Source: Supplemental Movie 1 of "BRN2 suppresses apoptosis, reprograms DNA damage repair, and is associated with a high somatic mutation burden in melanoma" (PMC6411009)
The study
The authors ask whether BRN2 (POU3F2), a tissue-restricted transcription factor expressed in melanoma, also has a part in how cells respond to DNA damage. They use a focused laser to damage DNA in the nuclei of living cultured cells and film fluorescently tagged proteins.

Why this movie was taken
It is the vehicle control (DMSO, 3 h before and during irradiation) for a companion movie with the PARP inhibitor olaparib. Human U-2 OS osteosarcoma cells, which do not make their own BRN2, were transiently transfected with wild-type GFP-BRN2. Right panel: GFP-BRN2 (green). Left panel: same field in blue, probably the DNA dye Hoechst 33342, though the movie's caption does not say. Not every cell need express GFP-BRN2. A 750 nm multiphoton laser irradiates a stripe at time 0. Confocal images every 10 s, from 30 s before to 7 min after irradiation; clock printed at top left. No scale bar given.

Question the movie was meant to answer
Does the distribution of GFP-BRN2 in the nucleus change after laser irradiation, and if so, where and when?

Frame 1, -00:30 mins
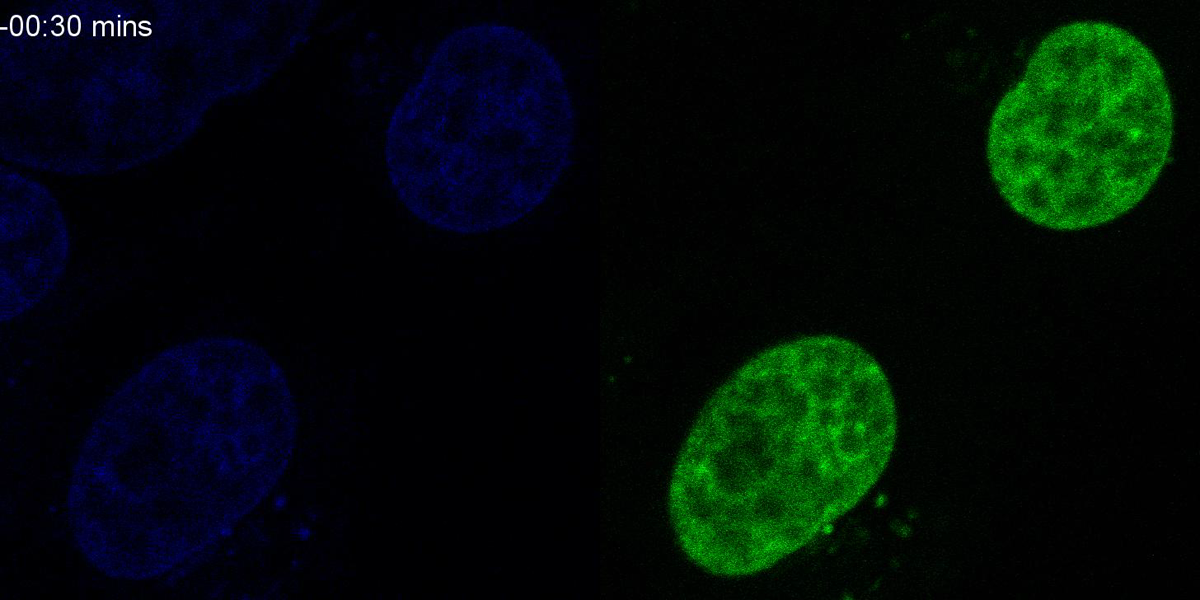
BRN2 is a POU-domain transcription factor that binds DNA through two linked domains, and here it is a guest: U-2 OS cells make none of their own, so every GFP signal comes from the transfected copy. Of the four nuclei visible by their probable DNA stain, only two carry GFP-BRN2, as expected from transient transfection.

Both expressing cells hold the protein almost entirely in the nucleus, where it spreads through the nucleoplasm but is depleted from rounded regions, the largest probably nucleoli. Its denser patches, including material around some of these dark regions, broadly follow the DNA pattern, which fits a protein that associates with chromatin, although a still image cannot separate bound from freely diffusing molecules. The few cytoplasmic specks beside the lower nucleus also appear in the DNA channel, so they may be autofluorescent vesicles or transfection debris rather than BRN2.

The laser will soon break DNA along a stripe. In other work, PARP1 senses such breaks within seconds and builds poly(ADP-ribose) chains that recruit repair factors and loosen chromatin. In this vehicle control, PARP should remain active. For now, 30 s before irradiation, neither nucleus shows a stripe of enriched or depleted GFP-BRN2; this is the baseline.

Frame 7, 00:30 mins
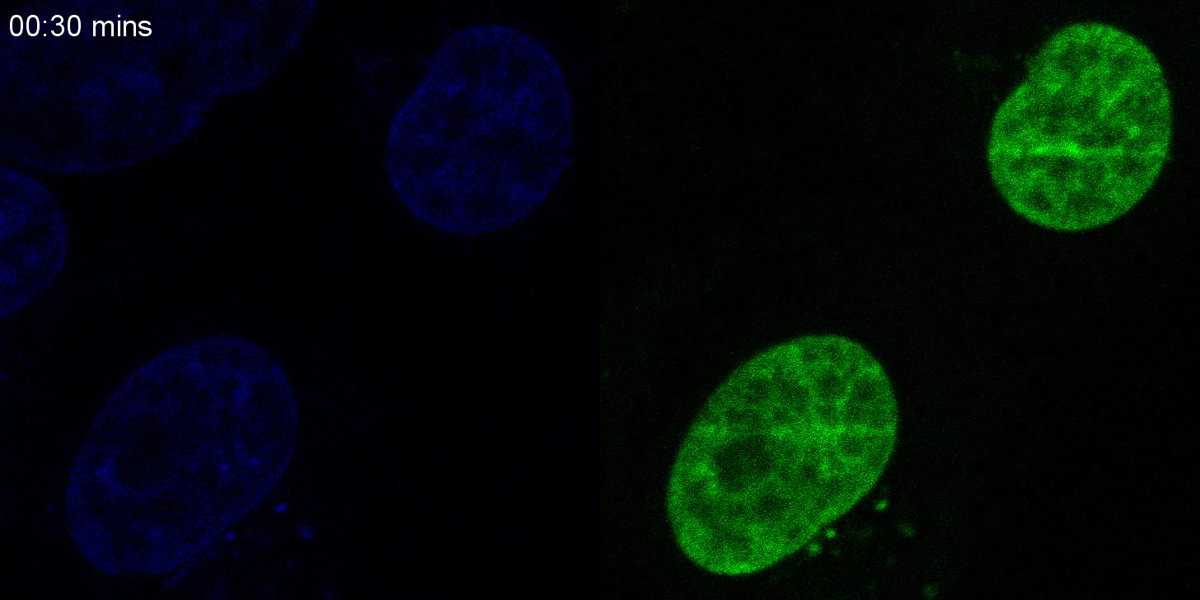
Both transfected nuclei are now gathering GFP-BRN2 along a narrow line across the nucleus, and the DNA stain shows that this is where the laser passed: the dye dims along the same line, by about a fifth in the upper nucleus and up to two fifths in the lower, fully by 10 s and with no further change by 30 s. Such an immediate loss is probably bleaching of the dye rather than chromatin loosening. BRN2 behaves differently, absent from the line at time 0 and then building up. In the upper nucleus it is faint at 10 s and about 40% above its starting level by 30 s; the lower nucleus builds a fainter line, first in the stretches beside the large, probable nucleolus and only from 20 s in the middle of the nucleus.

Seconds are too short for new synthesis, so BRN2 already in the nucleoplasm is probably diffusing in and being retained. In other work strong laser light can turn Hoechst into a green emitter and fake recruitment (PMC6392149), but that signal should come at once, whereas this one keeps growing. Local DNA crowding is also unlikely, since the stain falls where BRN2 rises.

This timing fits early PARP1 signalling known from other work, but BRN2 could instead bind breaks or newly opened DNA; this control alone cannot say which.

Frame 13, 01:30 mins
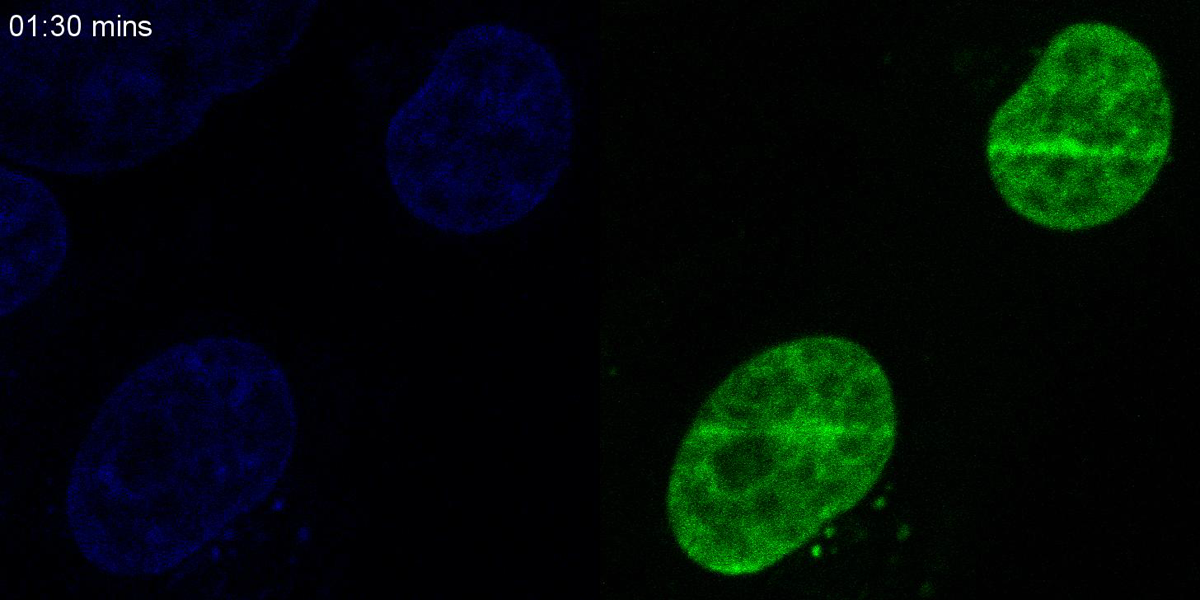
Both nuclei keep loading GFP-BRN2 onto the damaged track, so arrival still outpaces loss a minute after the first signal, but at different rates. In the upper cell the partial line of 30 s becomes a stronger band reaching nearly from edge to edge; mid-band BRN2 is now about 60% above its starting level, and its rise has slowed since about 1:00, as expected when binding begins to approach a balance with release. In the lower cell the middle of the track, between the probable nucleolus and the far nuclear edge, stands only about 40% above its start and is still climbing steadily.

The lower band looks weaker where it skirts the probable nucleolus, yet that stretch held only about half as much BRN2 and DNA stain to begin with. Relative to its start it has gained about 60%, more than the middle has. Its dimness therefore reflects sparse chromatin more than a poor response.

BRN2 stays abundant elsewhere in the nucleoplasm, so the track probably offers a limited set of local binding sites. The upper band keeps its width, while the middle of the lower track has widened by about half since 30 s. PARP-driven chromatin loosening, known from other work, could widen it, as could spreading of the damage signal. The dye remains dimmed along both tracks.

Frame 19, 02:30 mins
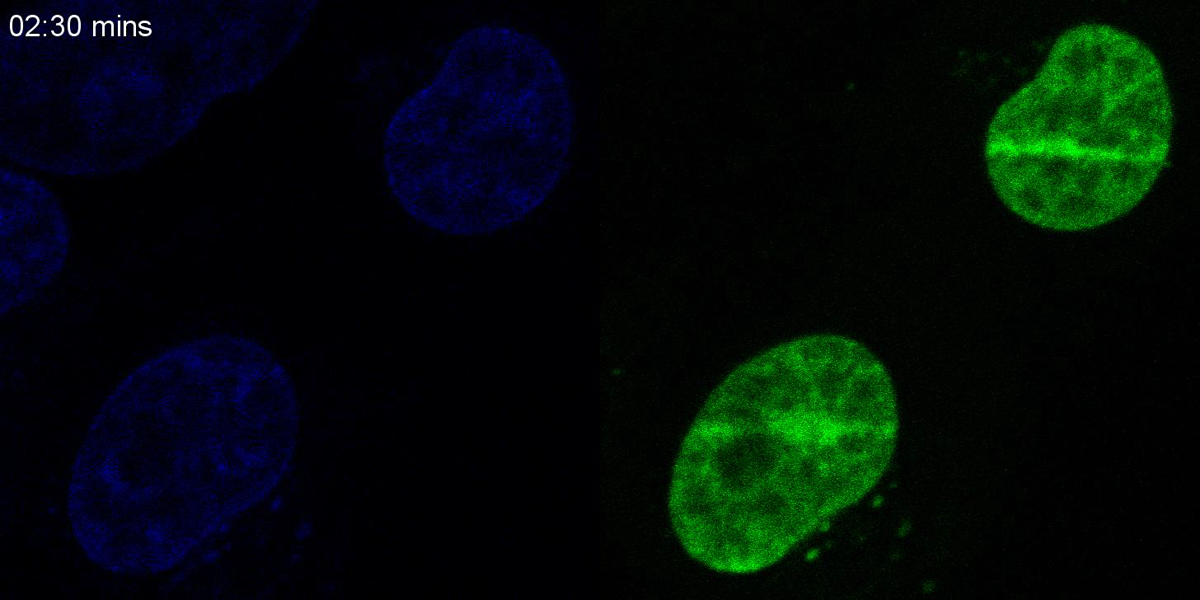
Both nuclei go on adding GFP-BRN2 to the damaged track, so binding still exceeds release two and a half minutes after irradiation. The upper band rises from about 60% to nearly 80% above its starting level in mid-nucleus, fills in toward the nuclear edges and begins to thicken slightly. In the lower cell the gain is local: between the probable nucleolus and the far nuclear edge the band grows into a broader, denser patch, from about 40% to 55% above its start, and a second bright piece forms at the edge beyond the nucleolus. The stretch skirting the nucleolus gains little and seems to have filled its sites.

The patch has grown on chromatin that was already rich in both DNA stain and BRN2 before irradiation, about a third and a quarter above the nuclear average. Dense chromatin should hold more dye, receive more damage if the dye helps absorb the laser, and offer more DNA for BRN2 to bind, so the patch probably reflects what the laser crossed. The stain there remains dimmed, so new crowding of DNA is not the cause. PAR-driven loosening or spreading of the damage signal beyond the laser path could account for the broadening, while a small focus shift could contribute.

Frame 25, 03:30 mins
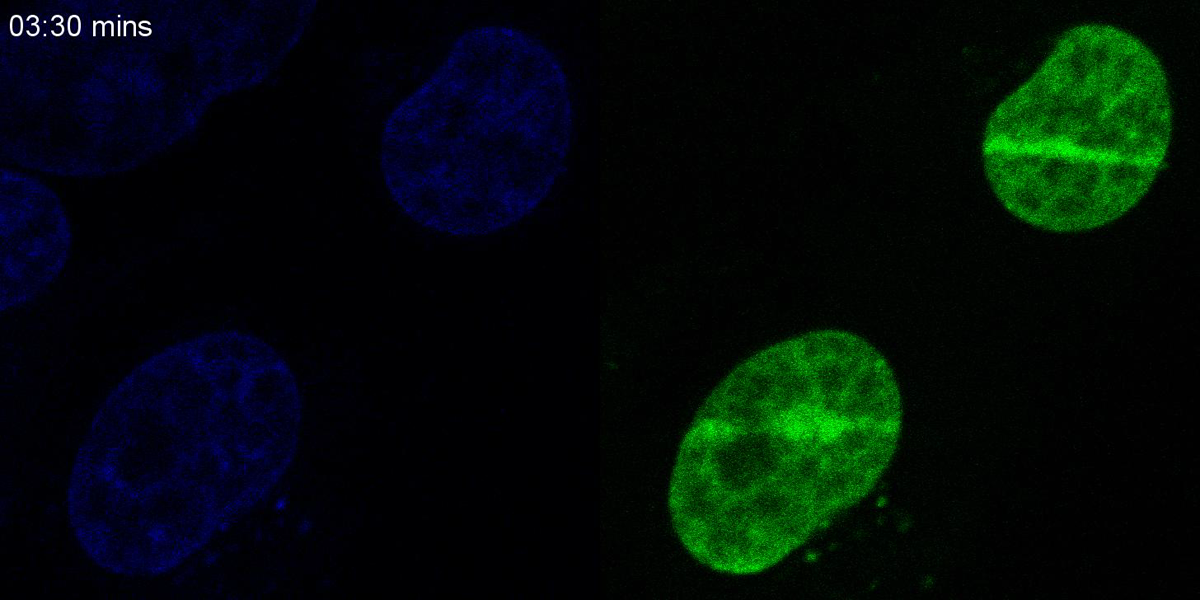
The upper nucleus now mostly holds the BRN2 it has gathered, at about 80% above the starting level in mid-nucleus, so arrival and release there are close to balanced. The lower nucleus is still loading: its central patch climbs from about 55% to nearly 70% above its start and broadens a little further, and the piece at the edge beyond the probable nucleolus nearly doubles its starting level. The stretch skirting the nucleolus stays level. Sites near sparse chromatin have apparently filled early, while those in denser chromatin are still gaining BRN2.

The upper cell's band tilts by a few degrees as the nucleus itself turns by about the same amount. A track that travels with its nucleus is what chromatin-bound BRN2 would produce, and it argues against a signal fixed to the laser's position.

In other work, PAR is degraded within minutes by the enzyme PARG, and PAR-held proteins such as PLK1 peak and then leave (PMC8287952). BRN2 shows no such departure yet. Either enough PAR persists, or BRN2 is also held by DNA or other proteins; this control cannot tell which.

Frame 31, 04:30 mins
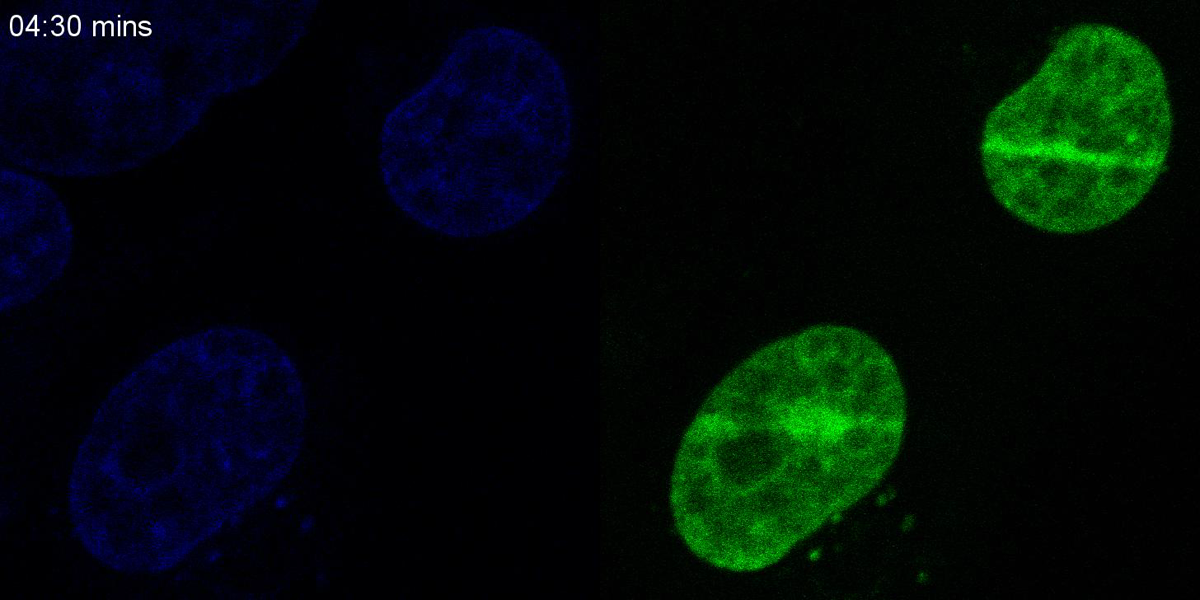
Both nuclei still hold GFP-BRN2 on their damaged tracks four and a half minutes after irradiation. The upper cell's band has stayed level for the minute, so arrival and release are balanced there. The lower cell's patch has almost levelled too, about 70% above its starting level, after small further gains in its brightness and width; the stretch beside the probable nucleolus no longer gains.

The lower nucleus drifts slightly, and its patch moves with it, which again suits BRN2 held on chromatin. The probable nucleolus also looks more sharply outlined, so a small focus change could account for subtle differences in the patch.

A steady band does not mean the same molecules stay put: transcription factors in other work often exchange within seconds, and BRN2 may be doing so here. What persists is probably the supply of binding sites, whether PAR, damaged or opened DNA, or partner proteins. Bleaching damage-bound BRN2 and timing its recovery would separate exchange from stable binding.

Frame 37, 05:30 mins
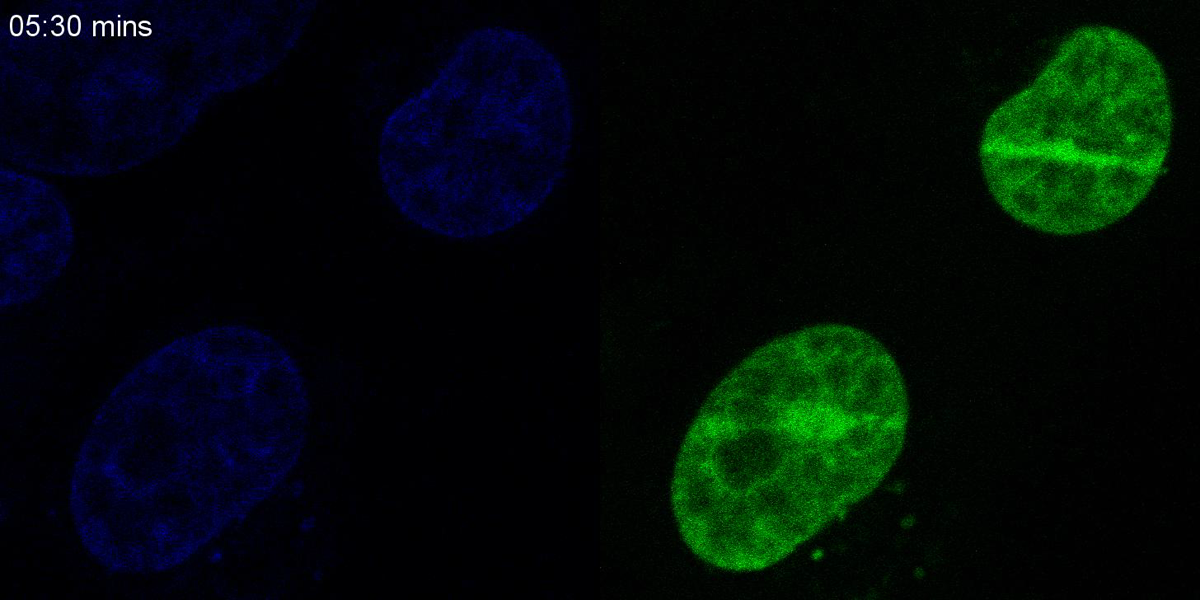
The two nuclei now part ways. The upper cell keeps its band at a constant level, so the sites that hold BRN2 there are still being maintained or are not yet repaired. The lower cell begins to lose enrichment: its central patch falls from about 70% to 60% above its starting level and becomes slightly broader and flatter, and the piece at the edge beyond the probable nucleolus and the thin stretch beside it also fade. Fading of the whole nucleus by bleaching cannot explain this, because the loss is relative to BRN2 elsewhere in the same nucleus, and the other BRN2-dense regions keep their contrast, which speaks against simple blur.

BRN2 may be starting to leave as PAR is trimmed or breaks are sealed, or the damaged chromatin may be spreading so that the same BRN2 covers more area; total enrichment across the widened patch falls less than its peak. A slow drift of the damaged layer out of the focal plane could also contribute, since this nucleus has been shifting. The unevenness along the track persists, and because all its stretches share one pool of BRN2, expression level cannot explain it; local chromatin and damage probably do.

The loss does not separate PAR removal from other kinds of release.

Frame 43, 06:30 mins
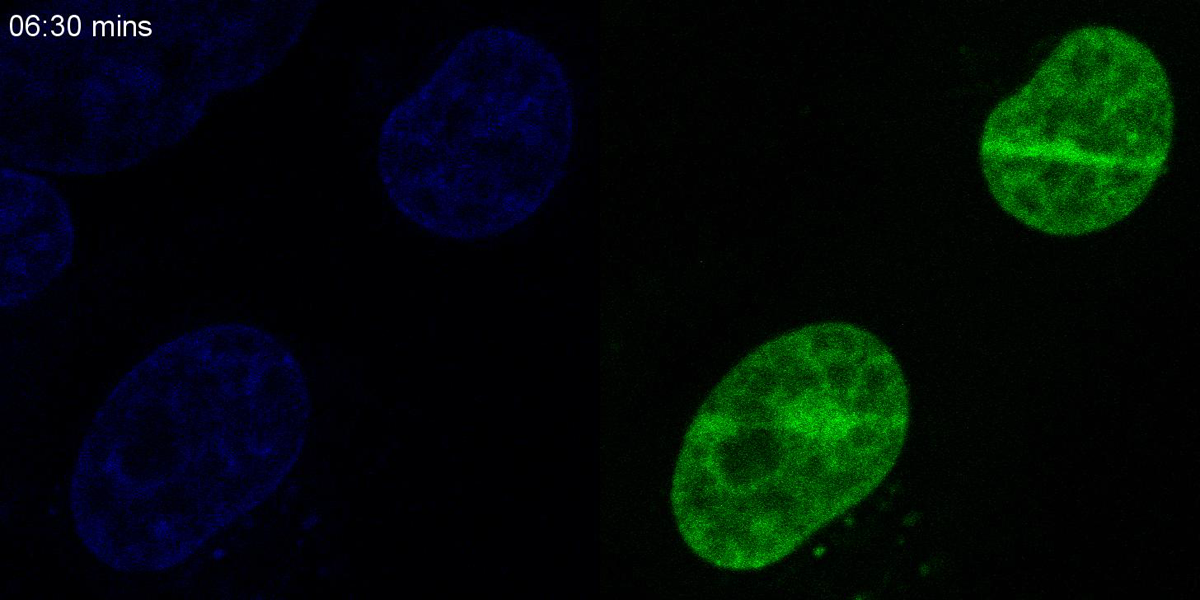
The upper cell's track persists unchanged at six and a half minutes, so its damaged chromatin has not detectably begun to lose its hold on BRN2. The lower cell's track goes on fading gently: the dense patch is lower, wider and softer-edged, a little under 60% above its starting level, and the thin stretch beside the probable nucleolus loses proportionally more. The trend has lasted two minutes, so it is not flicker, though spreading of the patch, true release and slow movement through the focal plane may all contribute.

If the dye is Hoechst, it probably absorbs the 750 nm light by two-photon excitation and focuses damage where DNA is dense. The movie fits this. The patch lies where the DNA stain was strongest along the path before irradiation and where the laser removed most dye, about two fifths, while the DNA-poor stretch beside the nucleolus lost about a quarter. Dye loss is not a count of breaks, however, and the upper cell, which lost less dye, recruited BRN2 faster, so dose alone does not set the response.

The track shows net retention, not that BRN2 takes part in repair. A GFP-only control would test whether retention depends on BRN2 itself.

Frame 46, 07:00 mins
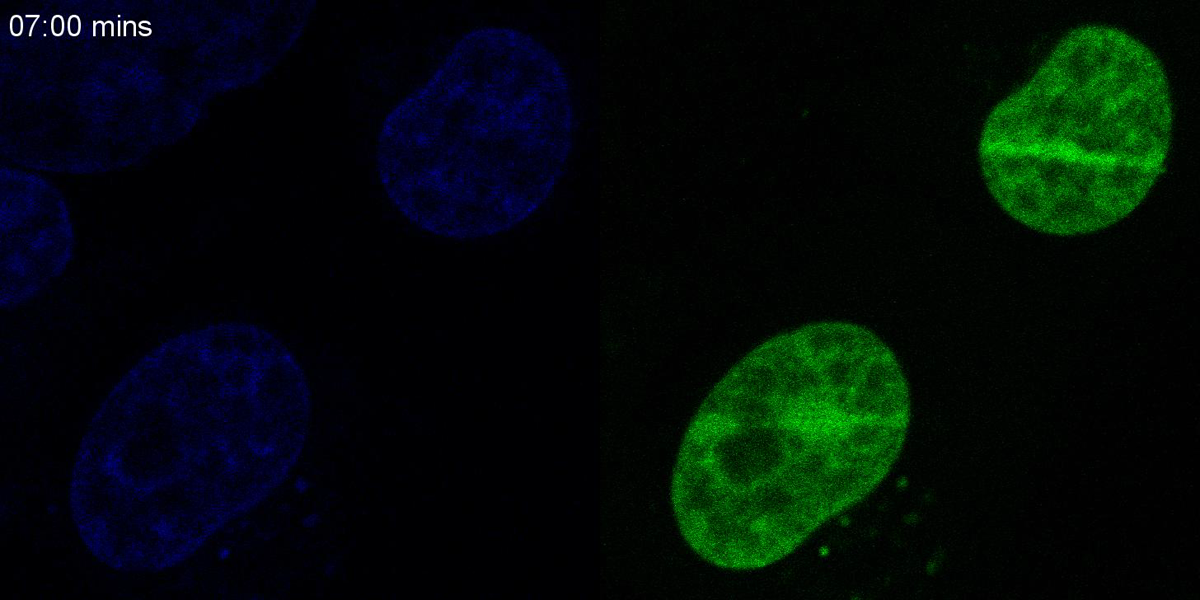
Both nuclei end the movie still holding GFP-BRN2 on their damaged tracks, so seven minutes after irradiation the chromatin still offers sites that retain it. The upper band remains close to its plateau, about 75% above its starting level in mid-nucleus. The lower cell's patch is flatter and wider than at its height, about 50% above its start rather than 70%, so this cell has passed its peak. Partial release and spreading of the damaged chromatin both fit, and a change in the layer of nucleus in focus may add to them. The specks beside this nucleus have changed position relative to it, which fits mobile cytoplasmic vesicles better than fixed debris.

For the question asked, BRN2 does redistribute: it gathers at the track within 10 to 20 s and builds over three to four minutes, then stays in one cell and partly declines in the other, while much of it remains elsewhere in the nucleoplasm. In the paper's olaparib companion the dye dims along the laser paths in the same way, yet BRN2 gains at most about 20% there and only slowly, so most of the recruitment seen here probably needs PARP activity. With two expressing cells in each film, how typical the band shapes are is unknown.

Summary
BRN2 normally binds DNA through its POU domains. Here the transfected GFP-BRN2 fills the nucleoplasm of two of the four U-2 OS nuclei, is depleted from probable nucleoli and broadly follows the DNA. Before irradiation neither nucleus has a track. By 10 s the laser has dimmed the DNA dye along a line across each nucleus, and on that line BRN2 begins to gather within 10 to 20 s. Such speed means existing protein is redistributing, probably by diffusing in and being retained. The upper band is about 60% above its starting level at 1:30, reaches about 80% near 3:00 and then stays almost level. The lower cell is slower: a dense patch grows and widens until about 4:00 to 4:30, reaching about 70%, then flattens to about 50% by 7:00. Much BRN2 remains elsewhere throughout. In other work PARP1 signals on this early timescale, and PARP activity is probably needed for most of the gathering, but what holds BRN2 here is unknown.

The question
Yes, GFP-BRN2 changes its distribution, and this movie shows it clearly for both expressing cells. BRN2 gathers on the laser stripe: absent at -0:30 and time 0, detectable at 10 to 20 s, strong at 1:30, near plateau by 3:00 in the upper cell and about 4:00 in the lower, and still present at 7:00, though declining in the lower cell. The dimmed dye marks the laser path independently, and BRN2 rises where the stain falls, which argues against DNA crowding. In the paper's olaparib companion the dye dims similarly but BRN2 gains at most about 20%, and only slowly; the same comparison argues against converted Hoechst light, a known artefact (PMC6392149). The answer is partial in other respects: each film has only two expressing cells, dye loss does not prove breaks, no GFP-only control is shown, and full departure is not captured.

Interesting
First, the lower cell retains BRN2 unevenly. Its dense patch lies where DNA stain and BRN2 were already highest along the path and where most dye was lost, while the thin stretch beside the nucleolus began with about half as much BRN2 and at 1:30 had gained proportionally more than the patch. Existing chromatin density probably explains much of the pattern. Co-imaging a break or PAR marker with BRN2 would test this.

Second, the lower track passes a peak and flattens after about 4:30 while the upper holds. This could be release, spreading of damaged chromatin or movement through the focal plane, and I am unsure which. The patch more than doubles in width, whereas the upper band thickens only modestly. Z-stacks with labelled chromatin would separate these.

Third, the upper band tilts by about three degrees between 1:30 and 3:30 as its nucleus turns, and the lower patch drifts with its nucleus. BRN2 is therefore probably held on chromatin, though each molecule may stay only briefly; photobleaching the band would measure exchange. The lower cell's probable nucleolus also looks more sharply bounded after irradiation, but a focus change is at least as likely as reorganisation.

